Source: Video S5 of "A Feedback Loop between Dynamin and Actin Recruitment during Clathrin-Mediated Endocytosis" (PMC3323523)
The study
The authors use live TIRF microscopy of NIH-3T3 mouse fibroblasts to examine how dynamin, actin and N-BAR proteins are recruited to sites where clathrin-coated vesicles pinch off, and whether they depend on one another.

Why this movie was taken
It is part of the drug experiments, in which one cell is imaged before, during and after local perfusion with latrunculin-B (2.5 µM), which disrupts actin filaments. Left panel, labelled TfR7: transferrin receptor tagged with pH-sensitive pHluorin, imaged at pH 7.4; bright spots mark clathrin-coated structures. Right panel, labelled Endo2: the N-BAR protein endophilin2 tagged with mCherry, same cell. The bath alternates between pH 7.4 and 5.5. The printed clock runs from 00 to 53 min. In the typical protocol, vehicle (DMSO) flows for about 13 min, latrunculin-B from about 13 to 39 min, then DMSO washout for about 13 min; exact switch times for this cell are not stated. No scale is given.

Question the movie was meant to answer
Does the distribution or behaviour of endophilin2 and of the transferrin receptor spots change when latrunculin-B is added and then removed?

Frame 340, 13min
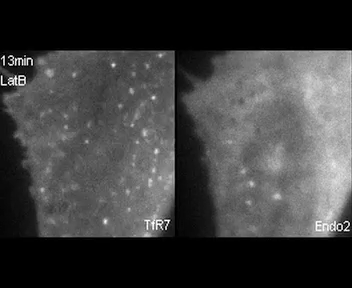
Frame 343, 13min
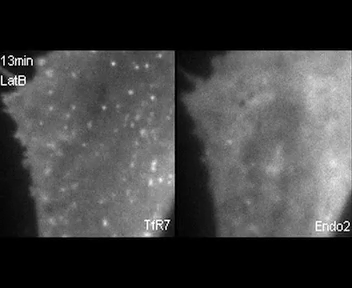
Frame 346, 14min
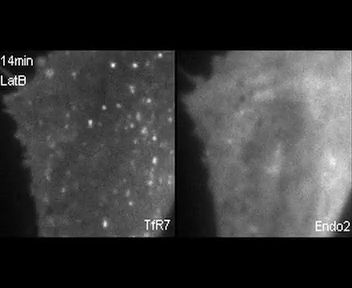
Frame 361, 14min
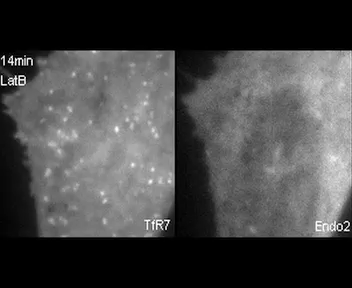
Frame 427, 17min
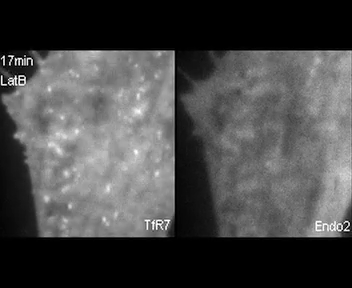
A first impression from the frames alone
Receptor spots that resist the haze dip lie mostly away from the endophilin2-rich left side. Frames: when the haze dims at 14 min and again at 51 min, bright compact receptor spots stand out mainly in the centre, upper body and far side, while left-side spots fade with the haze. Endophilin2 spots in the 50-51 min dip are mostly on the left. Established: acid quenches surface pHluorin, so sealed vesicles stay visible. Inference: left structures may be open or long-lived pits, while sealed vesicles form or linger on the other side. That is a spatial mismatch between endophilin2 visits and probable scission. It could also reflect uneven bath exchange.

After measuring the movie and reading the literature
Acid-resistant receptor spots favour one cell side
In one fibroblast, in both of two brief drops in surface receptor glow, receptor spots on one side faded with the membrane while brighter spots remained on the other side, probably because already internalised vesicles sit there, though new pinching was not measured.

The decisive test is missing: this movie lacks the acid series in which the authors score new sealed vesicles. The cause and any scission bias are therefore untested. What can be checked is which spots outlast two drops in surface glow, in one cell.

Acid darkens receptor exposed to the bath, so what stays bright is sealed inside. The glow falls at 13-14 min, around the latrunculin switch, and at 50-51 min, with a flat empty background. Similar dips occur in two of four other neutral-series movies. I infer imperfect perfusion.

In two of two dips, left spots faded with the haze (0.49 and 0.28, haze 0.51 and 0.42) while right spots kept more (1.55 and 0.72, haze 0.48 and 0.47). Both shifts exceed every non-dip window. The second right-side value is only marginally above haze. There is no upper-half bias, the centre is ambiguous, and dip-spot density is similar on both sides; the right ones are brighter. Following individual spots gave no consistent bias, partly because right spots move.

A bath gradient fits poorly, since haze falls together on both sides. Left dip spots lie on earlier receptor spots and stay put, like open pits. Right ones are more mobile, in and out of the dips. I favour a pool of older vesicles or endosomes on the right, about 65%. Against this, right-side contrast rose above baseline in the first dip, and the endophilin2 level began a modest fall about then, so a height or focus change remains possible.

In the acid-series movie of another cell about 81 resistant spots stand per frame, far more than my rough estimate of new events. They are unevenly placed, but surface signal is uneven too. The GAK movie shows survival on both flanks, not one. So the one-sided pattern is counted in one cell only.

The endophilin2 mismatch is weak. Left enrichment appears with noise-normalised counts and reverses with a fixed threshold in the second dip. Left dip spots follow raised endophilin2 (p 0.03-0.04, uncorrected); right ones show no significant excess.

Figure 1A shows unevenly surviving acid-resistant spots, and the group's earlier survey reports scission hot spots and endophilin2 at a subset of events. What remains new is a side-to-side contrast in one cell, probably with an ordinary cause. Interest is low.

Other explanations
1) Scission truly biased right, away from endophilin2, about 10%. For: right spots resist acid in 2 of 2 dips. Against: resistant spots are not scission counts; dip-spot density is similar on both sides; left dip spots, not right, carry raised endophilin2 in the prior 60 s (left z 4.29 v 3.11, p=0.03 and 4.47 v 3.14, p=0.04; right p=0.23 and 0.21; uncorrected, n=15-29 spots). Weaker at 33 s (left p=0.042, 0.052). Mid spots: p=0.049 at 33 s in dip 1, otherwise not significant. 2) Focus, flow or cell-height change on the right, about 15%. For: the 1.55-fold rise; endophilin2 level begins a modest fall about dip 1, and the mCherry level also shifts near the switch in S3 and S6. Against: dip 2 has no such shift yet keeps the asymmetry. Regional height was not tested. 3) Bath pH gradient, about 7%. Against: haze falls together and to similar depth on both sides within one kept frame, about 7 s. A gradient under the cell is not excluded. 4) Compression or detection, about 3%. Against: outside all non-dip windows in both dips.

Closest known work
Nearest: PMC3062526 (opened in passages), same lab and assay. Same: scission events cluster at hot spots, large long-lived coated structures host them, and endophilin2 is detected at only a subset, attributed mainly to detection limits. What is left as new: only the side-to-side contrast seen in accidental dips of one cell, with scission itself unmeasured. PMC3323523 (source, opened): Fig 1A uneven pH 5 spots. PMC5511353 (opened in passages): long-lived actin-controlled clathrin plaques; relevant to static left structures, different assay. Not opened, listings only: PMC4309520 and PMC3237600 (polarised receptor endocytosis), PMC9217951 (actin at stalled sites).

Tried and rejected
Haze gradient: not supported. Upper/lower bias: not found. Spot matching before v during dips: inconsistent between dips and unreliable for moving right spots. Fixed-threshold endophilin2 counts: ranking opposite to noise-normalised counts, so the left bias is not secure. Dip onset order: no side leads at about 7 s sampling. Spot-to-haze slopes outside dips: shallower on the right before the drug and after washout (0.57, 0.56 v left 1.07, 2.02) but not in latrunculin (1.03 v 1.13). S2 as clean support for polarity: weakened by uneven surface signal. Not run: regional height or focus test, regional map of the second S6 dip.

